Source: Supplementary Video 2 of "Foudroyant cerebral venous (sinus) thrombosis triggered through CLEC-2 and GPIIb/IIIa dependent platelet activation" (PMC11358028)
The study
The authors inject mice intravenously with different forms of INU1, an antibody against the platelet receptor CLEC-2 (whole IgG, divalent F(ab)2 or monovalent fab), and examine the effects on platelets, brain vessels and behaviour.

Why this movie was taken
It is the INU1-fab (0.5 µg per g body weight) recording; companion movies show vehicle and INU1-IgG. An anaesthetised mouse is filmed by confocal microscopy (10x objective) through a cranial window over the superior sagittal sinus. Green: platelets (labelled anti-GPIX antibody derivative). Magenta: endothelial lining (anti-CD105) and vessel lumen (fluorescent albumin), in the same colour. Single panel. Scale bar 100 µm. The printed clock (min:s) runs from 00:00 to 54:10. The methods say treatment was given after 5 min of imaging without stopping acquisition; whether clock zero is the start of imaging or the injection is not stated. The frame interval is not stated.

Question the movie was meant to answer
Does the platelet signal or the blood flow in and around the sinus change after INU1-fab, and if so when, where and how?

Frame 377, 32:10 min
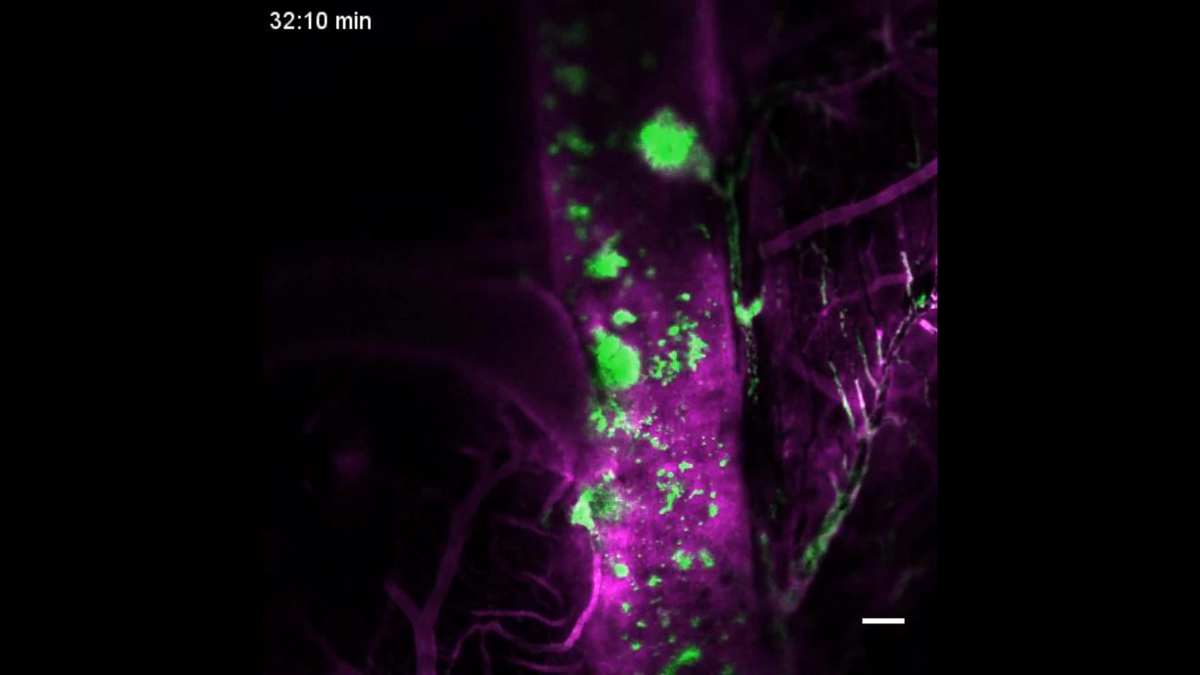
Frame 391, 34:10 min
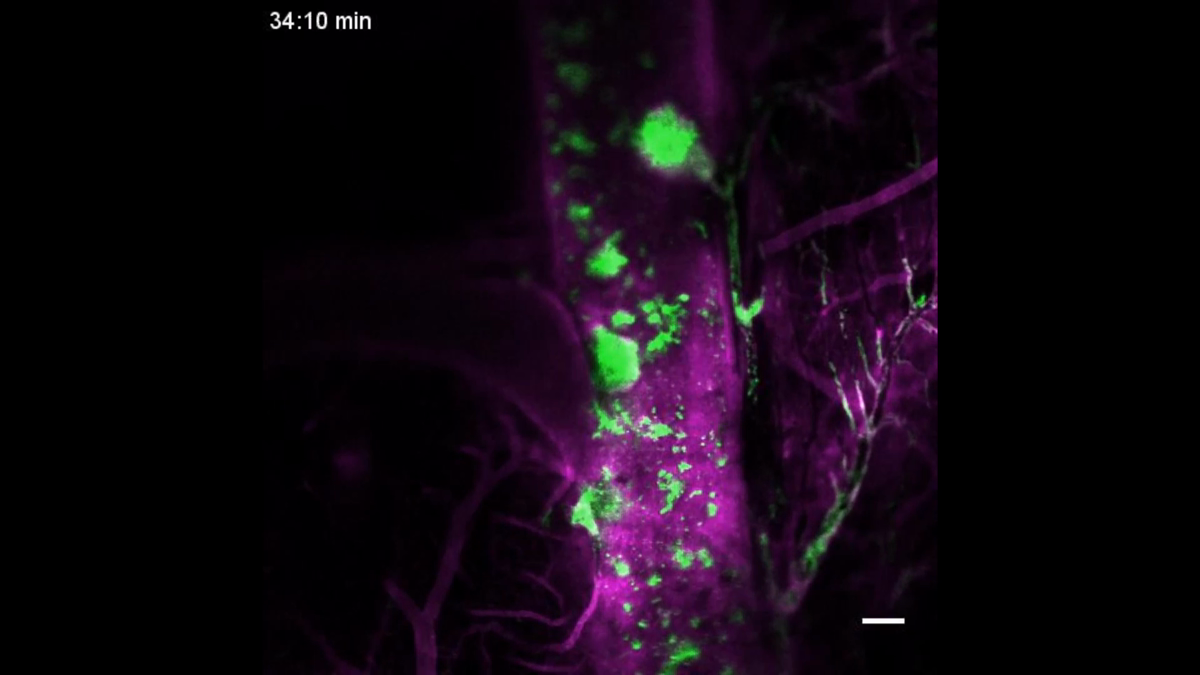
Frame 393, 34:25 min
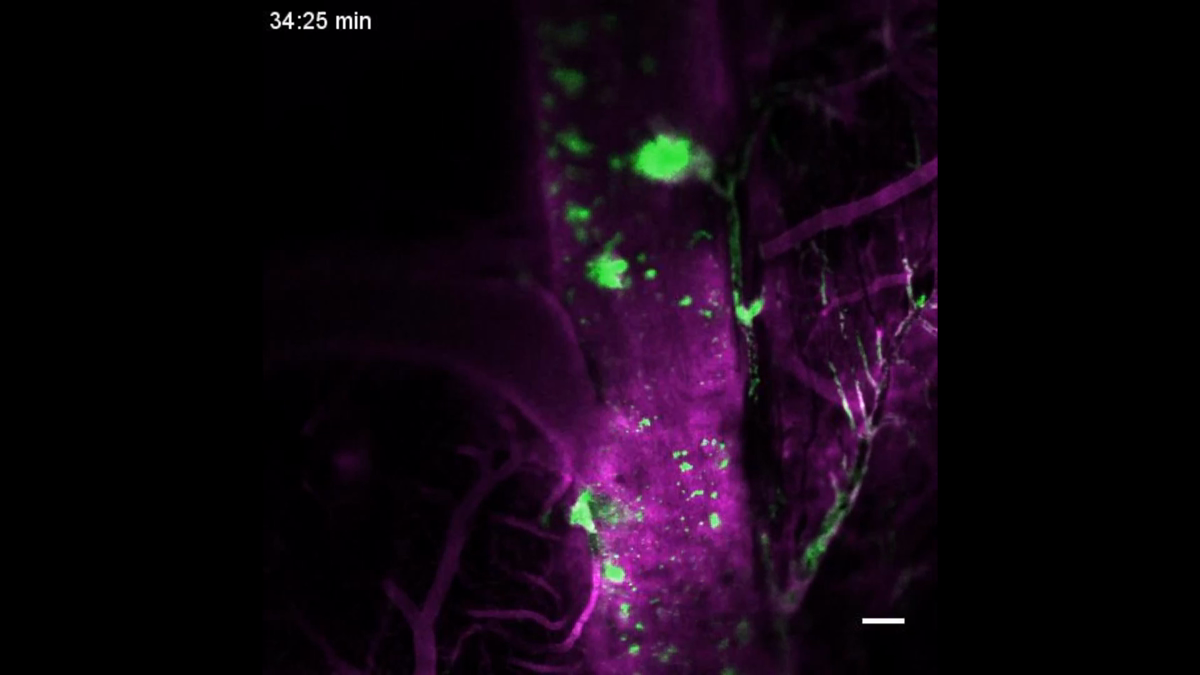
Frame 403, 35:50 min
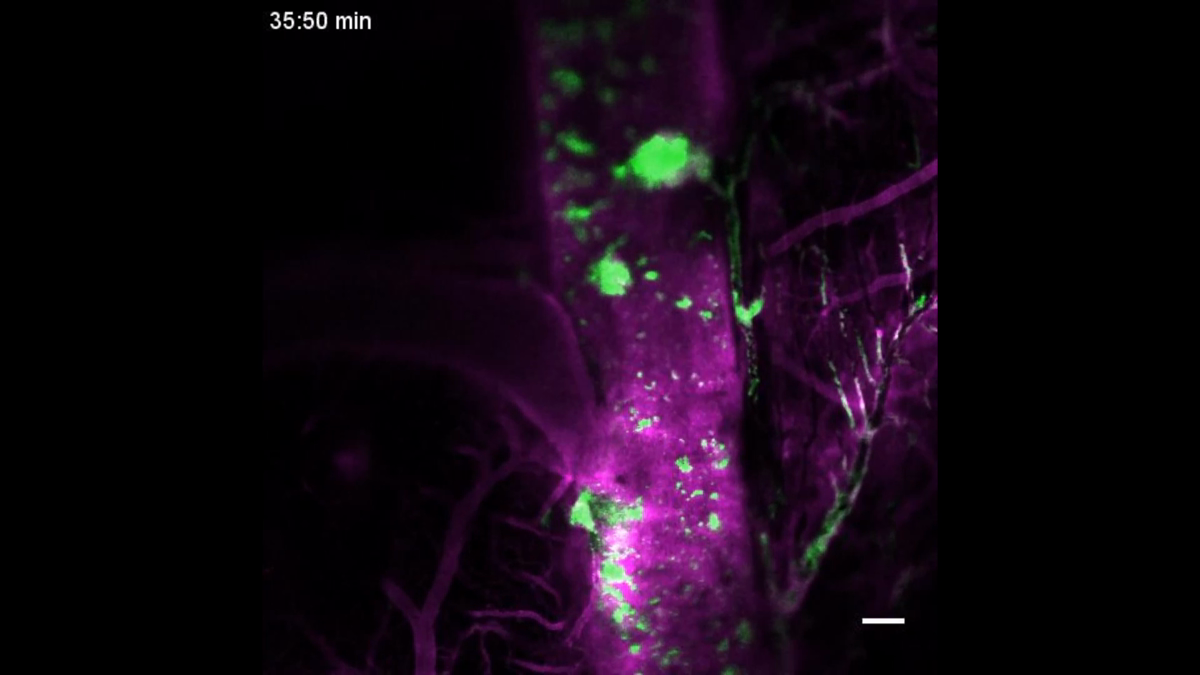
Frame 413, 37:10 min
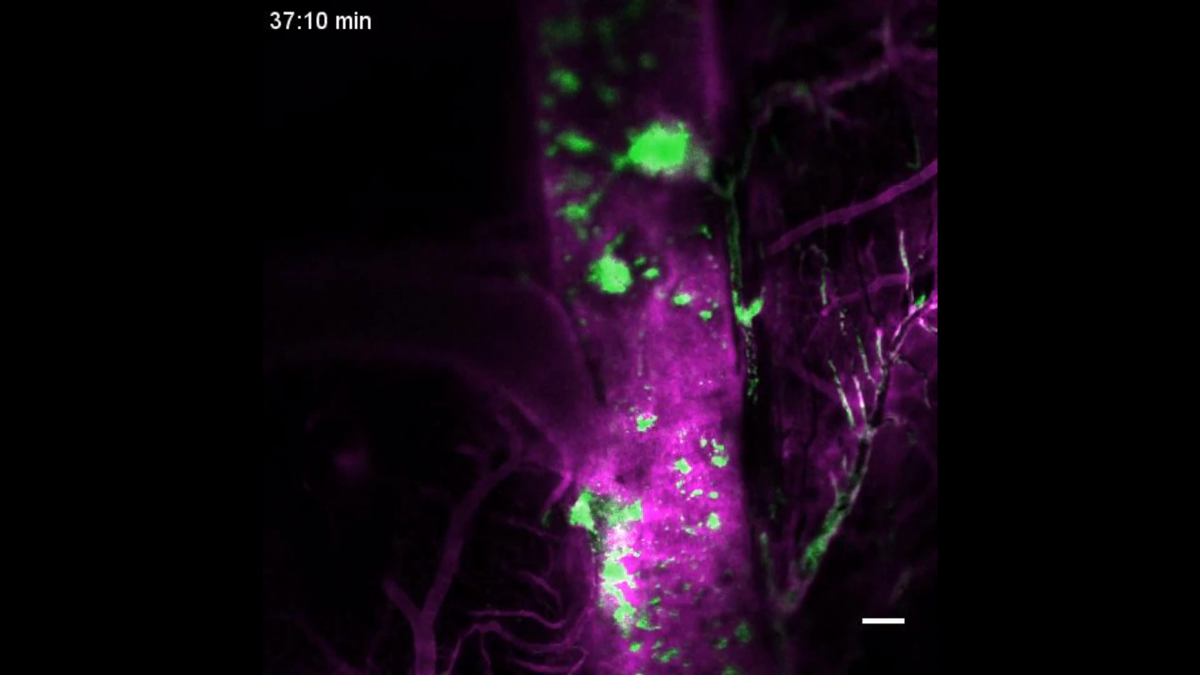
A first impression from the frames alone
The most compact thrombus leaves whole within about 10 s, after drag had pushed it the opposite way for minutes. Frames and notes: from 30:50 to 34:10 the platelet string and the core's edge move away from the side vein, and the core smooths into an oval. At 34:15 albumin beside it dims and the frayed band breaks. By 34:25 the core, the branched mass and many neighbours are gone, while the tributary plug and a wall cluster swing toward the confluence. Distant deposits and vessel outlines stay sharp, so focus loss is unlikely. Inference: a thrombus whose attachments were loaded in one direction may fail when drag reverses. Contraction may also have strengthened platelet–platelet links while shrinking wall contact. Smoothing and edge retreat might therefore foretell embolism.

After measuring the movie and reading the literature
Sinus clots vanish as surviving clots jerk backwards
Once, in one mouse brain sinus filling with platelet clots, a clot about 0.1 mm across and several neighbours disappeared between two frames, just as two large clots that stayed swung opposite to their slow drift over the previous minutes.

First, the limits. The causal claim, that reversal of drag tore the thrombus loose, is untested: reversal and loss fall in one interval, and large loss accompanied only 1 of 3 large backward jerks in this movie. There is one mouse and one event.

The event itself is real. Between 34:15 and 34:25 on the printed clock, the dense platelet thrombus at the confluence, the frayed mass beside it and several deposits further down disappear. The loss is 10,277 px against a median of 367 px per step, and close frames show the site empty. It is not drift: structures outside the sinus shift by no more than 0.1 px. The field was not perfectly steady. Sharpness and left-vessel albumin fell from about a minute earlier, and one sharpness measure recovers only partly, so focus may account for some lower deposits.

The most informative objects are those that stayed. From about f342 the top thrombus crept up the sinus, later joined by the core and loose pieces. In the frame of the loss the top thrombus jumped about 42 µm down and the star-shaped one about 19 µm. The first reader's opposite-direction claim is supported, but along the sinus axis rather than away from the side vein. Side-vein albumin dipped slightly, then brightened. I infer that drag reversed and masses were carried off; release of the mass could equally have redirected the flow.

The contraction story fails. The core was compact by about 29:20, did not become smoother afterwards and was growing. The top thrombus was as compact and survived. Ragged masses went too; among lower objects, rounder ones tended to stay. Loss was heaviest at the confluence (2 of 6 kept) and absent at the top (6 of 6 kept), but position gave no significant trend. Smoothing did not foretell loss.

Reversal is not sufficient either. Jerks near 41:05 and 45:30-46:05 moved the top thrombus 13-19 px without comparable loss, although the star barely moved, so they may have been local. An earlier, slower downward shift (f324-328) also cost no large mass.

Vehicle and INU1-IgG movies form no thrombi large enough to lose. The paper describes progression until death; Fig. 2c skips the event and its labels do not match the movie clock by eye. Sudden embolic loss in mouse veins is known (PMC8271579), and contraction has been linked to less embolism (PMC6524864). What is left is one measured coincidence of mass loss with reversed motion.

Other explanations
1. Release first: a mass partly blocking the sinus broke loose and this redirected flow, so survivors swung. For: same interval; side vein and tributary brighten afterwards. Against: later backward jerks occur, with the broad vein also brightening around f474-482, without such loss (a check plot). About 0.35; not separable from reversal-first at this frame rate.
2. Outside pressure event (gasp, seizure, downstream clot shift) as trigger of the flow change. For: left-vessel albumin and static sharpness change from about f384, before the loss. No physiological record. Overlaps with the main reading and rival 1; untested.
3. Focus or z displacement hiding deposits that stayed. For: sharpness dip before and at the event, incomplete recovery in the scale-free measure, fading of deposits at the bottom. Against: static shift 0.1 px or less, core stays absent, nearby small deposits remain visible. Full explanation about 0.1; may account for some lower deposits.
4. Splice or missing frames: clock runs on normally and right-side structures are continuous. About 0.03. The absolute clock is less certain because Fig. 2c labels do not fit it.
5. Contraction-driven loss of wall contact: about 0.05.

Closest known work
Nearest opened: PMC8271579 (opened at passages): intravital imaging of FeCl3-injured mouse femoral vein, counting embolic events as clot-size drops over 25% in 5 min. Same: sudden clot loss in a living vein. Differs: fibrin label, injury model; the passages I read report no flow direction or survivor displacement. 
PMC11358028 (source, opened): same movie, reports growth. 
PMC6524864 (opened at passages): clots of patients with pulmonary embolism contract less, suggesting less compact thrombi embolise. Differs: patient blood; opposite to the first reader's contraction idea. 
PMC12520524 and PMC2853564 (abstract openings only, not opened): fatigue rupture of fibrin clots under cyclic loading; P2Y12 stabilising carotid thrombi. 
LEFT AS NEW: one instance in the superior sagittal sinus of mass loss coinciding with reversed displacement of surviving thrombi. Searches on flow reversal and detachment gave no direct match in the open collection.

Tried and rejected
In-plane drift of static structures: none. Focus: a real sharpness dip that starts earlier; not enough to explain the absent core. 
Predictors of being kept (33 objects, uncorrected): solidity rho 0.29, p 0.10; area rho -0.26, p 0.14; position along the sinus rho -0.11, p 0.53. So no single monotonic trend is established, including for position; only the band counts differ. Below y 300, circularity rho 0.44, p 0.02: rounder objects, mostly small ones, tended to survive, opposite to the first reader's idea. 
Plug swing towards the confluence: small. Core segmentation before f333 merges neighbours and at f392 includes another piece (solidity 0.87), so those shape values are approximate. Frames about 8 s apart give no blood velocity.

